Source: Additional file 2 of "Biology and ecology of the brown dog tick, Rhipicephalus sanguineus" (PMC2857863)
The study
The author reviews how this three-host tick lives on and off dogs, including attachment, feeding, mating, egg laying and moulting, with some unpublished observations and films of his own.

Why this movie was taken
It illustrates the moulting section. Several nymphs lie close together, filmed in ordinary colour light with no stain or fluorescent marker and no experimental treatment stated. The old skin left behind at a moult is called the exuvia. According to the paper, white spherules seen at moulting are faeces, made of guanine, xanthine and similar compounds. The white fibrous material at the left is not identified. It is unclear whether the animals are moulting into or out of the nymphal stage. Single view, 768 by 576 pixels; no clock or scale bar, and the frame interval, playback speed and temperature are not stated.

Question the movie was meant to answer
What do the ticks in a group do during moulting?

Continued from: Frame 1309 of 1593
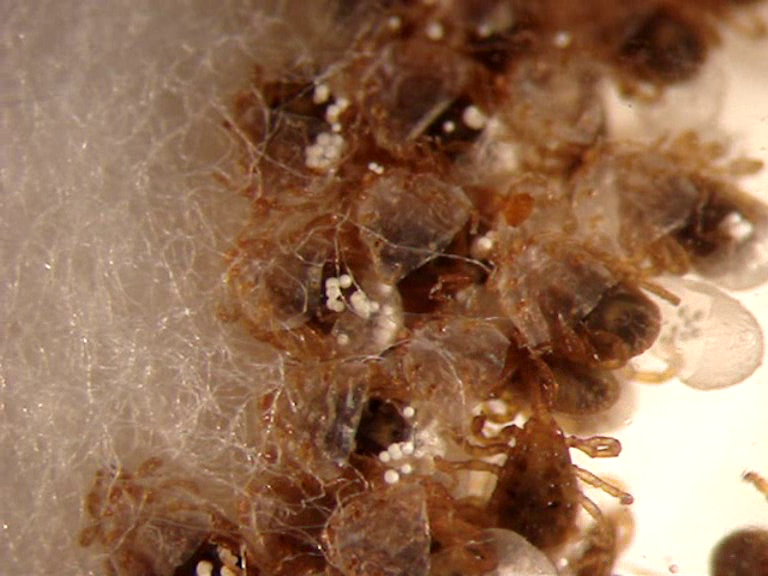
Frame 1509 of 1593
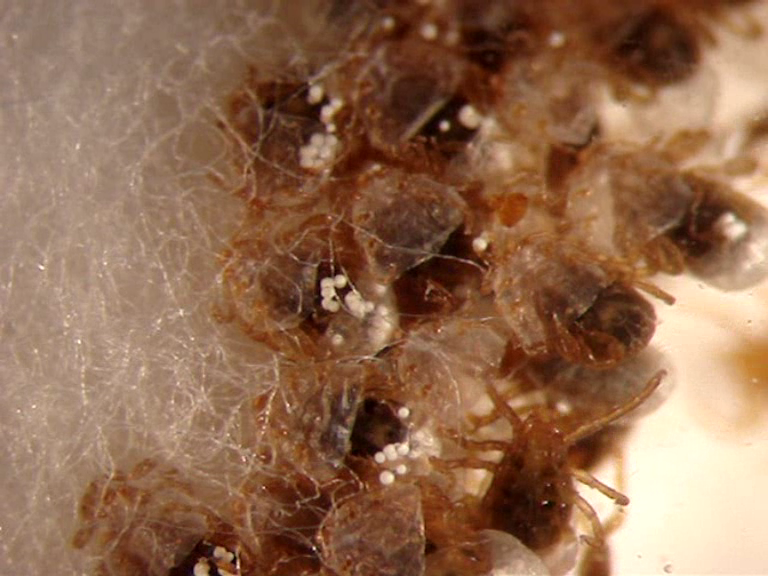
The upper tick's cast rear skin is finally carried off, and a neighbour leaves the crevice beside it. The tick that had slid partly out beneath the skins emerges further, leaving a rounded pale skin behind. A dark body with a hooked leg then appears at the clear wall's rim, probably the same animal. As it works along the edge, the wall swings outward, slides away and leaves view. It was probably pushed or dragged off, as light shed cuticle would be, though turning out of the focal plane is possible.

The tick it came from keeps its rear fully exposed, with radial grooves and a scalloped margin, and its folded legs along the side. It does not move back while the wall is removed, and its front remains under the other half of the skin, so its moult is still unfinished.

The newly emerged lower tick stays put but begins searching. Its looped open-side foreleg uncurls quickly, extends outward, then slowly sweeps up toward the exposed skin. This probably lets Haller's organ, near the leg tip, sample odour and humidity where a neighbour has just left. Another tick comes in under that leg, while a third shows raised forelegs briefly and goes.

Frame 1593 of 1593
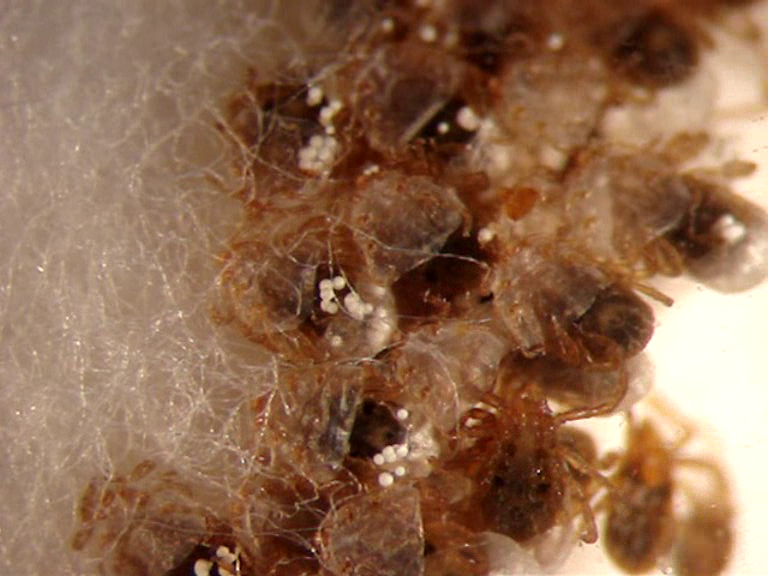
The newly emerged tick turns from searching to taking hold, and the crevice just vacated fills again. Its foreleg sweeps outward, then swings back quickly and hooks over the pale rounded skin, while its opposite legs fold inward. The claws probably now anchor it, after a sweep that may have sampled odour through Haller's organ. Reddish-brown cuticle spreads across that pale skin, so a tick is probably moving in beneath the neighbouring skins. Beside the emerged tick, a rounded rear appears and then partly withdraws beneath it, perhaps the same animal entering front first.

Two more ticks come in from the open side and end close together near its rear, narrow fronts toward the group.

At the end, the upper moulting tick is half out: its rear half is bare, but its front is still covered. The lower one has left its skin and is gripping its neighbours. The movie therefore shows two rear-first moults at different stages amid steady traffic of free ticks, which use the skins as a crowded, shared refuge and may help to strip loose cuticle from others. Most faecal clusters stay put. Whether odour, humidity or simply shelter keeps the ticks there remains untested.

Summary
A fed hard tick digests its meal, builds new cuticle beneath the old, then leaves the split skin. Here the skins split crosswise and ticks leave rear first; times are frame numbers because the real interval is unknown.

Two moults can be followed. In the upper one, the clear rear half of the skin slips back off a tick whose ringed, grooved rear is already visible at frame 1. It moves in steps (about 120–175, 625–660 and 840–960), leaves the rear bare by 977 and is carried out of view by 1509; the front stays covered to the end. In the lower one, a tick hidden under a walker until about 700 backs out slowly. It frees a hind leg by 880, then slides out in a quick burst with its legs unfolding (1108–1150). By 1593 it has searched with a foreleg and hooked it over a neighbouring skin.

Around them, free ticks wedge in and hold (21–553), slide deeper (701–817), pass through (701–977), and come and go (461, 1101, 1509, 1593). Most faecal clusters stay put.

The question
The movie answers much of it. During moulting in this group, the enclosed ticks shed the rear half of the skin and back out, while already free ticks walk over them, squeeze between skins, touch neighbours, and stay or leave. Neighbours are not synchronous: one completes its exit while the other stays half covered.

Not shown are the first splitting of a skin and voiding. The author's companion film shows a spherule appearing at the split while the tick is still enclosed. Four legs on one side of free ticks (977) exclude larvae, but do not separate nymphs from adults.

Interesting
1. Neighbours may help to strip loose skin. The upper tick's rear skin moved mainly while free ticks pushed or climbed across it, and the exposed body showed no visible pulsing, unlike the contractions described in the author's film of a female. The timing is clear; the cause is not, because the skin may already have been loose. Film moulting ticks alone and in groups, and compare how long and how completely the skin comes off.

2. Skins also serve as refuge. Ticks repeatedly enter and refill gaps between them (141, 817, 1593), perhaps for humidity, contact or odour. Offer ticks intact, washed or artificial skins at controlled humidity, with and without faeces; guanine attracts at least one other hard tick in an olfactometer (PMC12191319).

3. Many skins lie alike, front toward the fibres and rounded rear outward, with faeces at the opening between (frame 1). Anchoring the front would let a tick back out into open space, as the lower one does, and voiding would precede this. I am moderately sure of the alignment, less of the cause, since the group could have been placed this way. Film engorged ticks on different substrates through ecdysis.

